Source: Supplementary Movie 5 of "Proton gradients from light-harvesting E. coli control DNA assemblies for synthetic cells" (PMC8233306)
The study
The authors combine engineered E. coli carrying a light-driven proton pump with cell-free compartments, and test whether pH changes can control DNA structures at compartment surfaces. One compartment is the giant unilamellar vesicle (GUV), a cell-sized lipid bilayer sphere. One DNA structure is a flat DNA origami plate that can link to others into sheets and bind the outside of the GUV through cholesterol-tagged DNA.

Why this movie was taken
It compares the membranes of osmotically deflated GUVs (c/c0 = 1.8) without and with membrane-bound, polymerised DNA origami. These are confocal time series of lipid vesicles, not living cells. After a title card, two panels play side by side. Left: plain GUV, lipids labelled with Atto488 (green). Right: GUV covered with DNA origami, with the origami, not the lipid, labelled with Cy3 (orange). Each panel has its own clock in seconds; at the end they read 12.0 s (left) and 11.5 s (right). Scale bars appear to read 15 µm.

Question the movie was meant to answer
How does the outline of each vesicle behave over several seconds, and does it differ between the plain and the origami-covered GUV?

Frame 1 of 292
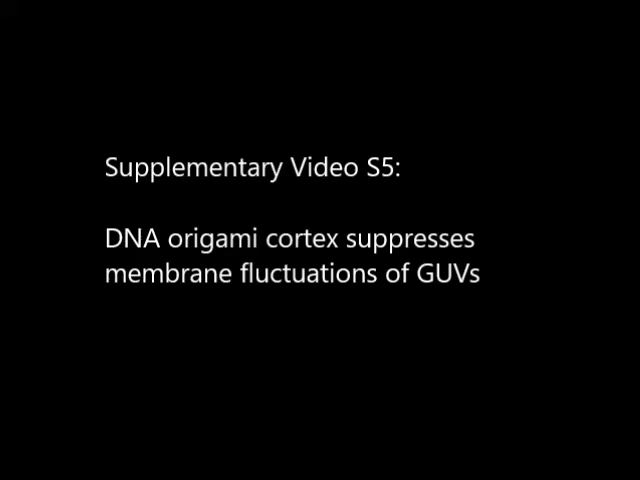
The system is a minimal cell envelope: a closed lipid bilayer, either bare or coated on its outer face with linked DNA origami plates anchored by cholesterol-tagged DNA. The cholesterol inserts into the outer leaflet, so the DNA sheet lies against the membrane much as an actin or spectrin cortex lies against a plasma membrane, though here outside and without motors.

Deflation gives the membrane freedom to move. Water crosses the bilayer far faster than solute, so if c/c0 = 1.8 is the outside-to-inside osmolarity ratio, an ideal vesicle would shrink to about 56% of its volume while keeping its lipid area. That leaves nearly half again as much membrane as a sphere of that volume needs. With tension low, thermal energy is known to make such a soft bilayer undulate; a linked DNA shell could resist this by adding bending and shear stiffness. The origami might instead alter shape by crowding or taking up spare area, and a less deflated vesicle would also look quiet.

No vesicle is visible yet, so its state cannot be judged. The title card gives the authors' conclusion, that a DNA origami cortex suppresses fluctuations, which the outlines must now test.

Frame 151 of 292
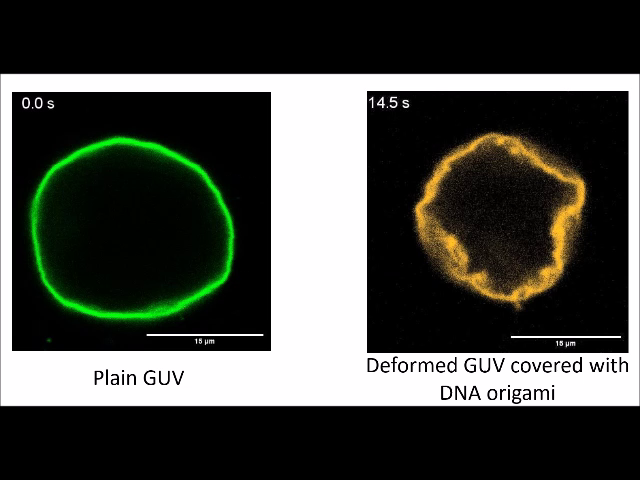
The two envelopes are storing spare area in different ways. The bare bilayer is a two-dimensional fluid with no shear stiffness, so its lipids can flow and the deflated vesicle takes a gently uneven, rounded outline with broad flattened stretches and soft corners, as a low-tension membrane should. The origami-coated vesicle, of similar size, is crumpled: its Cy3 shell has sharp corners, inward dents and thickened, patchy stretches. A linked sheet cannot flow freely as volume falls, so it may have buckled and pulled the anchored bilayer with it. Linking may also bend the envelope: in the study's Supplementary Movie 8, a round GUV gains flat, thickened facets within 40 minutes as plates link, though that GUV also shrinks. The thick bands here may be folds, stacked plates or shell tilted through the optical section; the lipid itself is not labelled.

These dents weaken my earlier alternative that the coated vesicle might look quiet simply because it is less deflated, since it is clearly not taut. One view of each shows shape, not motion, so suppressed fluctuation remains untested. The clocks, at 0.0 and 14.5 s, are not synchronised.

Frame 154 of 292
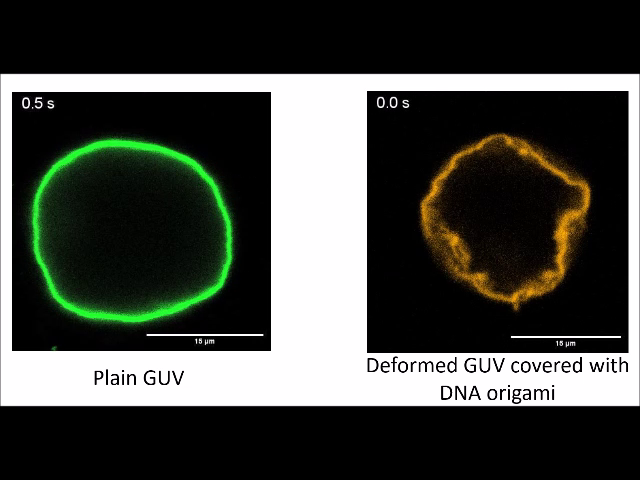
The bare bilayer is already changing shape within half a second. Its peaked crown relaxes into a broader arc, the lower left flank flattens inward and the underside bulges, each by roughly a third to half a micrometre. Because different stretches move in different directions, this is deformation as well as any drift. Broad, shallow changes of this size fit thermal undulation of a slack fluid membrane, where long-wavelength bends cost least energy.

The coated vesicle's clock resets from 14.5 to 0.0 s, so these views probably come from the end and start of one recording, not from consecutive moments. Across that gap the origami shell keeps the same corners, right-hand dent, inner folds and small basal tag, with only a slight shift. Its wrinkles therefore look locked in, as expected if linked plates resist shear and cannot rearrange. The dimmer Cy3 signal at the reset is not origami loss. Two time points could still miss transient motion between them.

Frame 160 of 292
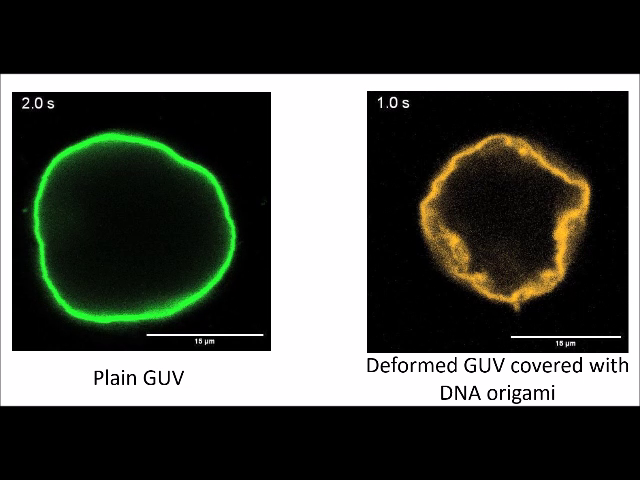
The bare bilayer keeps moving its spare area around, with bends forming and disappearing within about a second. Its upper-right shoulder goes from convex to flat to clearly dented by 2.0 s, when an equally deep hollow, about 0.2 µm, also marks the left flank. The lower-right corner and the nearly straight underside beside it smooth into one convex arc, while the right flank flattens, juts out by about 0.8 µm to a blunt point and rounds again. Dents and bulges in different places at once fit a membrane rearranging at nearly constant area and volume. Bends several micrometres across in a tension-free bilayer in water are expected to relax within tenths of a second to seconds, so thermal undulation suffices, though weak flow could contribute.

The origami shell keeps its corners, dent, folds and basal tag through 0.0, 0.5 and 1.0 s. Consecutive samples now partly answer my worry about missed motion: wrinkles hold while bare membrane reshapes, probably because linked plates resist bending and shear. The uniform Cy3 brightening is probably a display or acquisition effect, not new binding.

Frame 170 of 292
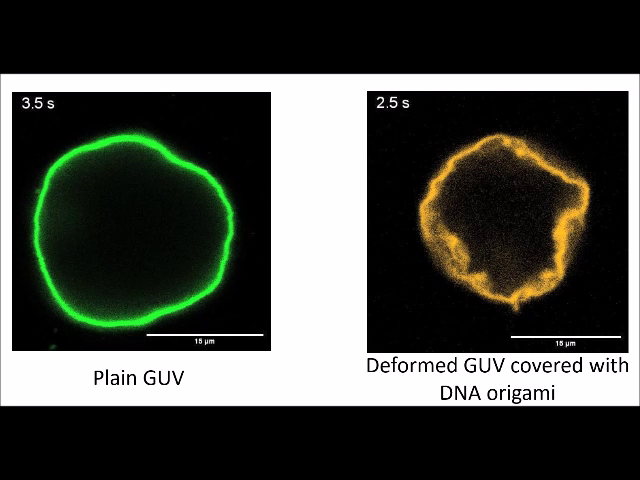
The bare bilayer is fluctuating back and forth rather than deflating steadily one way. Its upper-right dent shallows by nearly half to an almost straight slope at 2.5 s, is deepening again by 3.0 s and is deepest, about 0.4 µm, at 3.5 s. Meanwhile the lower-left flank goes from hollow to convex, the base bulges out by roughly half a micrometre, and a new hollow forms beside it on the lower right. Reversal without obvious shrinkage fits thermal bending of a slack membrane, where a hollow in one place is offset by a bulge elsewhere at nearly fixed volume. The dent's return near its old site suggests a slow, broad mode, though one recurrence could be chance.

The origami shell shows no clear change from 1.0 to 2.5 s: corners, right-hand dent, folds and basal tag all persist. This extends the evidence that its buckles are held elastically, probably by links between plates. Because Cy3 marks only the DNA, quieting of the lipid beneath is inferred from its cholesterol anchorage, and ripples below optical resolution remain possible.

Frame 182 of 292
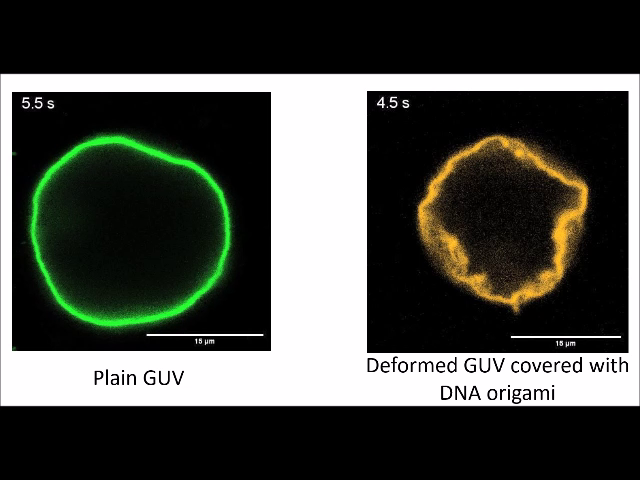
The bare bilayer is relaxing different bends at different rates. The lower-right hollow shrinks by 4.0 s, as the corner beside it draws in by about 0.7 µm, and has become a convex arc by 4.5 s; the right flank sharpens to a blunt point at 4.0 s before rounding by 5.0 s. The upper-right dent instead persists for the whole interval, losing about half its depth, from nearly 0.4 to 0.2 µm, as it turns into a long, shallow slope. In a fluid membrane, broad bends relax far more slowly than narrow ones because they store little bending energy and must push more water aside. The lasting dent may therefore be part of a slow, low-order mode, or of the deflated vesicle's average non-spherical shape, with faster undulations riding on top. Its persistence makes pure chance less likely for the earlier return.

The origami shell still holds its corners, right-hand dent, folds and basal tag from 2.5 to 4.5 s. Since its inward bends include tight ones, which a bare fluid membrane should relax quickly, their survival points to elastic support, probably from the linked plates.

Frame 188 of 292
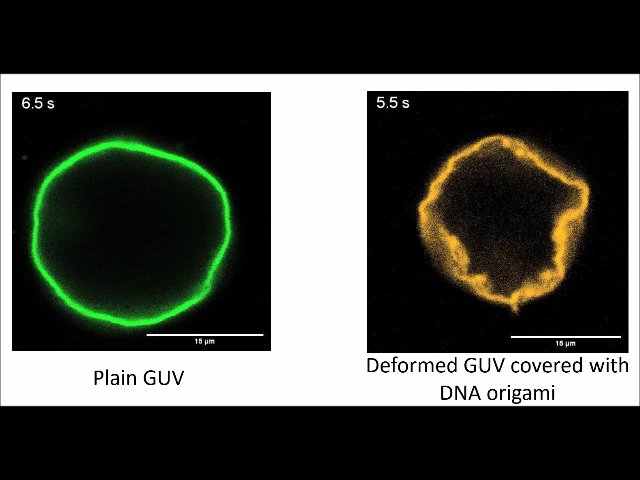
The bare bilayer has lost its most persistent bend: the upper-right dent becomes a convex arc between 5.5 and 6.0 s, leaving a small kink on the right shoulder just below it, while the lower-left flank moves in by roughly 0.6 µm. By 6.5 s the crown's left side has sunk by nearly 1 µm, one of the largest steps so far; the kink has rounded off, the lower-right flank has caved in, and the hollow beside the basal point has smoothed. The blurred lower-right membrane is probably tilted through the section or moving during the scan. Rigid rotation is unlikely, because the hollows shift while the basal bulge stays near the bottom. More probably, thermal modes are adding and cancelling, with water displaced inside and lipid flowing freely.

This weakens my suggestion that the dent belonged to the vesicle's average shape; a transient, slow mode fits better, though half-second sampling misses the steps between.

The origami shell keeps its corners, right-hand dent, folds and basal tag from 4.5 to 5.5 s, so its buckles have outlasted even the bare membrane's slow bend.

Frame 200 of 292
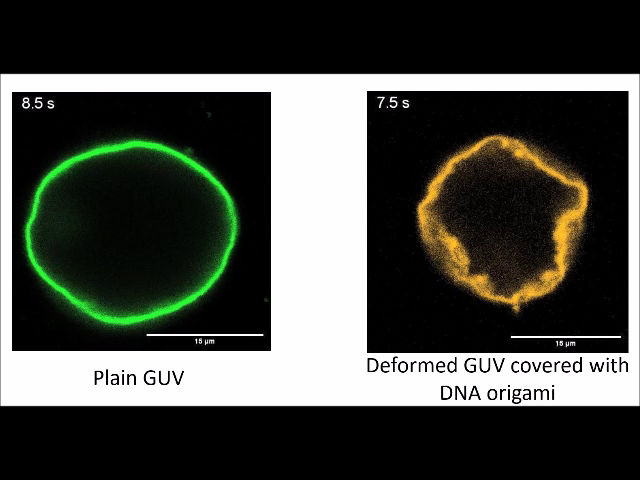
The bare bilayer is now bending on two scales at once. A tight notch a few micrometres wide forms on the lower-left flank by 7.5 s and is nearly smoothed out by 8.0 s, fitting the faster relaxation expected of narrow bends. Meanwhile the whole section lengthens sideways by roughly 1.5-2 µm from 6.5 to 8.5 s while its height barely falls, and the left flank becomes hollow above a blunt bulge. This resembles a slow elliptical mode. Because volume should hardly change in two seconds, the vesicle probably flattens along the unseen axis, although tumbling or drift through the focal plane could also widen the section.

The upper-right hollow returns faintly at 7.0-8.0 s before rounding out, so its earlier loss was not final; a recurring slow mode or weak shape bias remains possible.

The origami shell keeps its corners, dent, folds and basal tag from 5.5 to 7.5 s, showing neither local rebending nor this whole-body stretch.

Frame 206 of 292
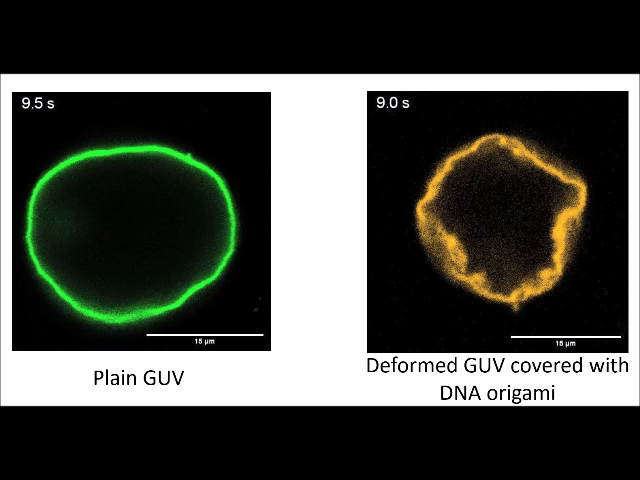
The bare bilayer is exchanging one set of bends for another while its broad sideways stretch persists. By 9.0 s the crown has flattened, with a faint central dip, the upper-right shoulder is hollow, and the lower-right membrane has already moved in by roughly 0.7 µm to form a narrow notch. By 9.5 s the shoulder hollow has become shallower and the left flank has filled out, while the notch has widened from about 4 to 5 µm. The section keeps its width but loses nearly 0.9 µm in height. Short bends thus turn over within about half a second to a second while the slow elliptical mode lasts, as expected for a slack fluid membrane, though motion through the focal plane could still contribute.

A small labelled speck, probably lipid debris or a tiny vesicle, stays beside the upper-right membrane throughout. If it is attached, this also argues against rapid rotation.

The origami shell keeps its corners, dent, folds and basal tag from 7.5 to 9.0 s, so its buckles still show no turnover.

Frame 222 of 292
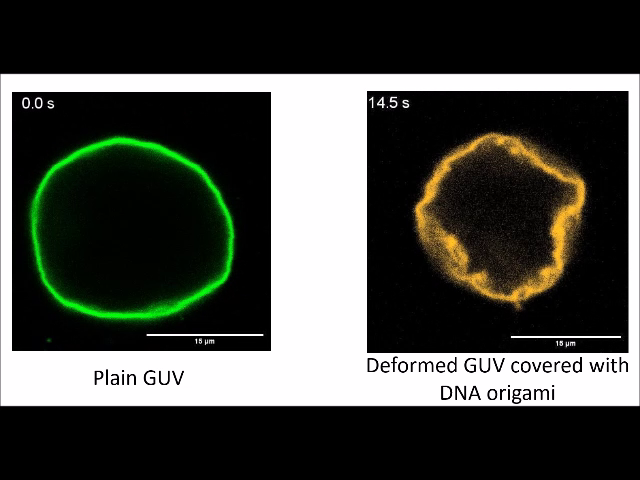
The bare bilayer keeps turning over its bends to the end of its series at 12.0 s. The lower-right notch smooths out by 10.0 s as the lower-left flank moves in by up to 0.8 µm. A hollow as deep as the lost notch opens nearer the base at 10.5 s and has gone by 11.0 s, as the lower-left flank fills out again. The upper-right shoulder caves in slightly at 10.0 s and has filled out by 11.0 s, a hollow crosses the upper left at 11.5 s, and a flat, faintly dipped crown replaces it at 12.0 s. The broad stretch lasts throughout, fitting fast short bends on a slow mode.

The small lipid speck leaves the membrane after about 10.0 s, so it was at most weakly held, and I no longer take it as evidence against rotation.

The bare vesicle's taller, peaked outline is the recording restarting at 0.0 s, not a relaxation. The origami shell keeps its corners, dent, folds and tag from 9.0 to 11.5 s. Since 0.0 s it has turned by about 2 degrees and drifted about 0.4 µm as one body, without rebending; its 14.5 s view repeats an earlier image. The contrast supports cortex-like stiffening, though from one vesicle each and without labelled lipid beneath the origami.

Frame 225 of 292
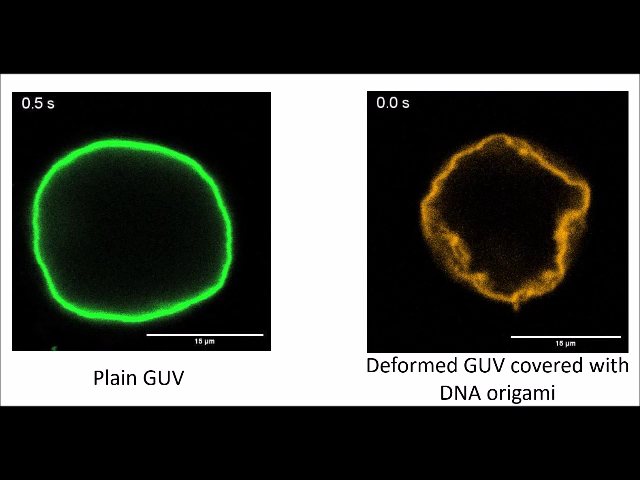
The bare bilayer is replaying its first half second, so this is not independent evidence of fluctuation. As before, its peaked crown spreads into a broader arc, its lower-left flank flattens inward and its underside sags slightly, as a slack fluid membrane does when it shifts spare area between bends.

The origami shell again jumps from 14.5 to 0.0 s, and this repeat resolves its slight shift. Between the two images its apex is displaced by about 1 µm toward the right-hand corner while the basal tag barely moves, and the corners, right-hand dent and inner folds move together. That fits a turn of about 3 degrees, plus about half a micrometre of drift, of one nearly rigid body. Because the shell was already turning gradually between 0.0 and 11.5 s, both images probably belong to one recording, in which the shell turned as a unit over 14.5 s without remodelling its buckles, as an elastic linked sheet should. Small differences in fold sharpness could come from focus.

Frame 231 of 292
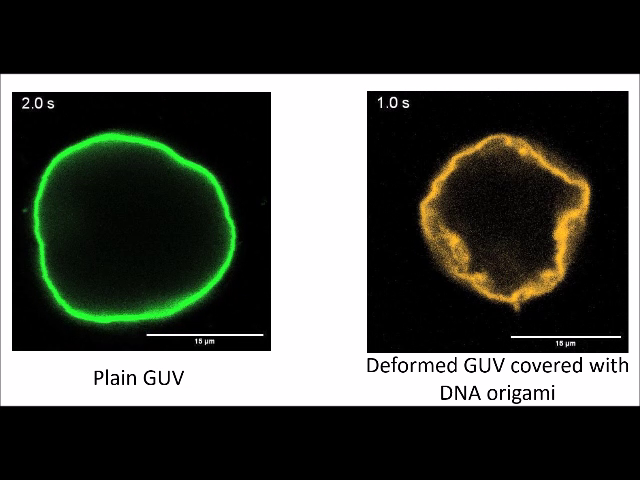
The bare bilayer is repeating its 0.5-2.0 s sequence, so this adds no independent fluctuations, but it shows how neighbouring bends are coupled. The upper-right shoulder draws in slightly and flattens at 1.0-1.5 s. It becomes a dent by 2.0 s mainly because the adjoining crown rises by roughly 0.6-0.7 µm and leaves it behind, rather than by sinking further. The lowest part of the base hardly moves, so this is bending, not whole-vesicle drift. In a closed fluid membrane the rising crown must be filled with water from elsewhere; the lower-right corner, which draws in by about 0.6 µm in the same step, and the left flank probably supply part of it. Meanwhile, the right flank juts out by about 0.8 µm at 1.5 s and then rounds.

The section ends nearly 1 µm taller and a little wider, so not all the volume exchange is visible in this plane; the vesicle probably narrows along the unseen axis, or its focal section shifts.

The origami shell, also replaying, keeps every corner and fold from 0.0 to 1.0 s, without any such exchange between neighbouring stretches.

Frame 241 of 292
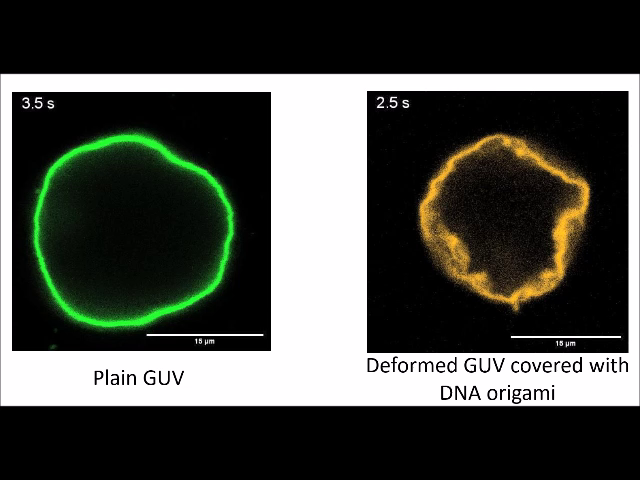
The bare bilayer is replaying 2.0 to 3.5 s, so this is not new evidence, but the order of bends helps explain their reversals. The upper-right dent opens into a nearly straight slope at 2.5 s, as the right flank draws into a blunt point. It is already re-forming at 3.0 s and is deeper at 3.5 s. By then shallow hollows also mark the upper left and the lower right beside the basal bulge, while the lower-left flank has filled out.

At this scale water's drag overwhelms inertia, so a membrane cannot ring like a spring. The dent's return is therefore not a rebound. It could be a fresh thermal push, or, since the dent only shallowed and never vanished, a slow hollow briefly masked by a faster outward bend. Several hollows together suggest that shorter modes briefly share the spare area with broader ones.

The origami shell, also replaying, keeps its corners, dent and folds from 1.0 to 2.5 s, as expected if elastic links hold its shape against such pushes.

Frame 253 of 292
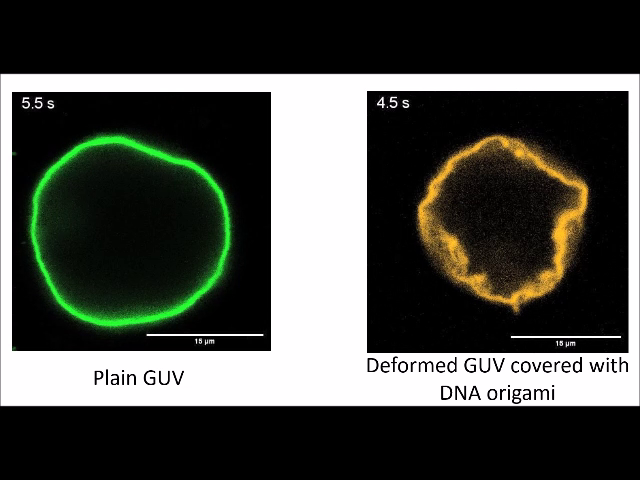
The bare bilayer is replaying 3.5 to 5.5 s, which adds no independent fluctuations but shows how its lasting dent opens. The hollow stays at nearly the same place on the upper right while the crown beside it sinks by up to about 1 µm and its peak moves nearly 2 µm away, leaving a long, shallow slope by 5.5 s. The floor of the dent hardly moves, so the hollow loses depth, from nearly 0.4 to 0.2 µm, mainly because its bulging neighbour subsides. The whole section drifts only about a quarter of a micrometre, so this is bending. Lowering curvature over such a broad stretch releases little bending energy, so the slow step is probably moving water past the membrane.

The change is not smooth: the crown peaks at 4.5 s, broadens at 5.0 s and peaks again at 5.5 s. A small kink on the lower-left flank at 4.0 s is gone by 4.5 s, so faster thermal bends probably ride on the slow relaxation.

The origami shell, also replaying, keeps its corners, dent, folds and tag from 2.5 to 4.5 s; its dent does not spread, as expected of elastically held buckles.

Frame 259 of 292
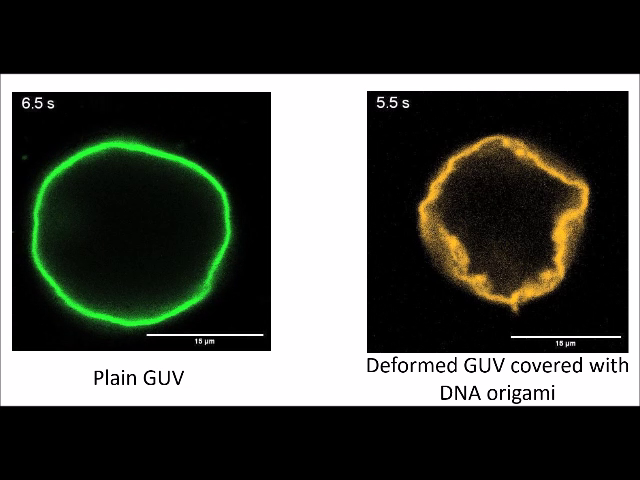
The bare bilayer is replaying 5.5 to 6.5 s, so nothing here is independent, but the way its dent ends qualifies my last note. After shallowing slowly, the remaining upper-right hollow becomes convex in one half-second step, the membrane moving out by roughly 0.4 µm as the lower-left flank, nearly opposite, moves in by about 0.6 µm. A bend relaxing only against water's drag should slow as it flattens, so a fresh thermal push probably helped to fill it, perhaps with water displaced from that flank.

The hollows then seem to pass around the right side, from upper-right slope to shoulder kink to caved-in lower-right flank. Rotation does not explain this: from 6.0 to 6.5 s the crown and basal point both shift the same way, toward that flank, whereas turning would move them oppositely. As the flank sinks, the left side of the crown drops by nearly 1 µm, while the right shoulder and the hollow beside the basal point fill, consistent with water moving between neighbouring bends. The section also loses about 2% of its area, so some of the exchange is out of view.

The origami shell, also replaying, keeps its corners, dent, folds and tag from 4.5 to 5.5 s.

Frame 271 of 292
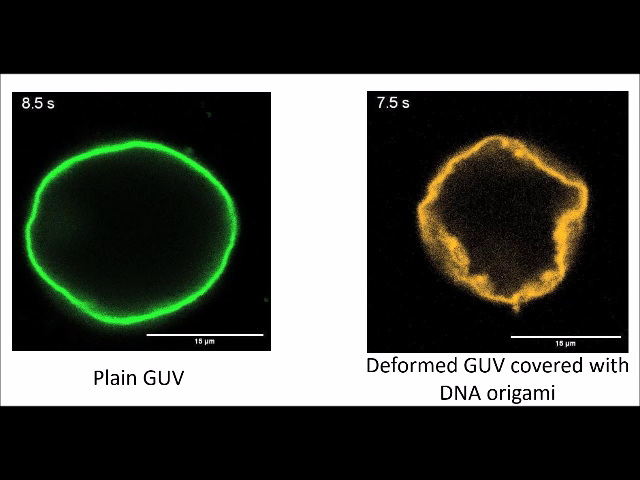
The bare bilayer is replaying 6.5 to 8.5 s, so this adds no independent fluctuations, but it shows that the tight lower-left notch has a precursor. That stretch is already blurred at 7.0 s, before the notch appears at 7.5 s beside a blurred base. The membrane was probably bending inward and tilting through the optical section, so part of the dimple may have lain above or below it; motion during the scan could also smear it. The flank is nearly straight at 8.0 s, but a shallow, blurred hollow is back at 8.5 s, so my first pass caught only a brief smoothing.

The sideways stretch instead builds gradually, each flank ending roughly 0.7 µm farther out. In-plane drift cannot move both outward, which supports a slow, broad shape change with faster bends on top, though a shifting focal section remains possible.

The origami shell, also replaying, keeps its corners, dent, folds and tag from 5.5 to 7.5 s.

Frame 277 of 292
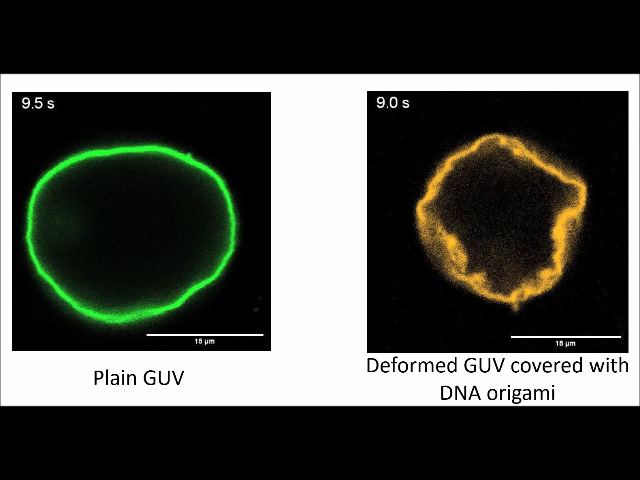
The bare bilayer is replaying 8.5 to 9.5 s, so this is not independent evidence, but it shows a narrow bend growing by widening. The lower-right membrane is smoothly convex at 8.5 s and moves in by roughly 0.7 µm by 9.0 s, making a notch about 4 µm wide. By 9.5 s the notch is only slightly deeper but about 5 µm wide. Its sharp step within half a second fits a single thermal kick, and its spreading fits a fluid bend lowering its curvature. The basal point meanwhile spreads into a blurred arc, probably tilted through the section or moving during the scan.

The crown sinks about 0.6 µm over both steps, while the left flank fills out and the width barely changes. The upper-right shoulder instead dents at 9.0 s and largely recovers by 9.5 s. Water displaced by the falling crown may help push the left flank outward, making the outline boxier, although unseen motion along the third axis could contribute.

The origami shell, also replaying, keeps its corners, dent, folds and tag from 7.5 to 9.0 s, as expected if its links hold the buckles.

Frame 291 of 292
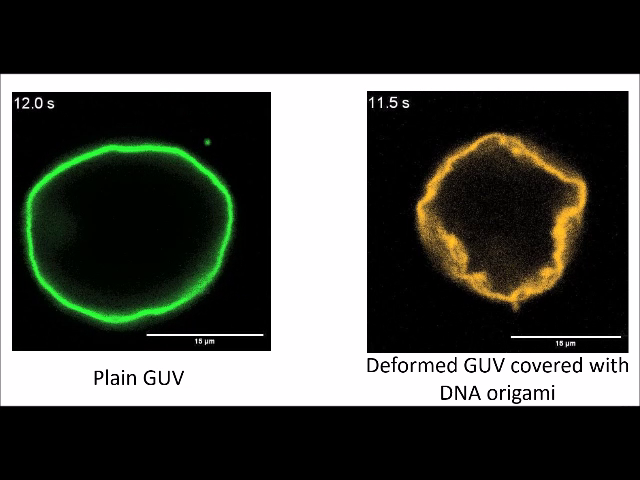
The bare bilayer is replaying 9.5 to 12.0 s, so its fluctuations are not new, but its last steps show neighbouring stretches trading places. At 10.5 s two hollows flank a basal bulge, and both are nearly gone by 11.0 s. At 11.5 s the left flank juts to a blunt point beneath a hollow shoulder. By 12.0 s the point has withdrawn and the shoulder has moved out, each by roughly 0.6 µm. Such opposed motion is bending, not drift, and probably shuttles water locally at little cost in volume.

The origami shell, also replaying, keeps its corners, dent, folds and tag from 9.0 to 11.5 s. The movie therefore answers its question for this pair. Over each series the radius varies at a given angle by about 0.34 µm (standard deviation) in the bare vesicle but only about 0.08 µm in the coated one, part of that from the shell's slow turn. Linked plates probably cause this. Elsewhere, straight origami bound to mildly deflated GUVs left their shape unchanged [PMC5824810], so binding alone need not crumple a vesicle, but its effect on fluctuation needs unlinked origami as a control here.

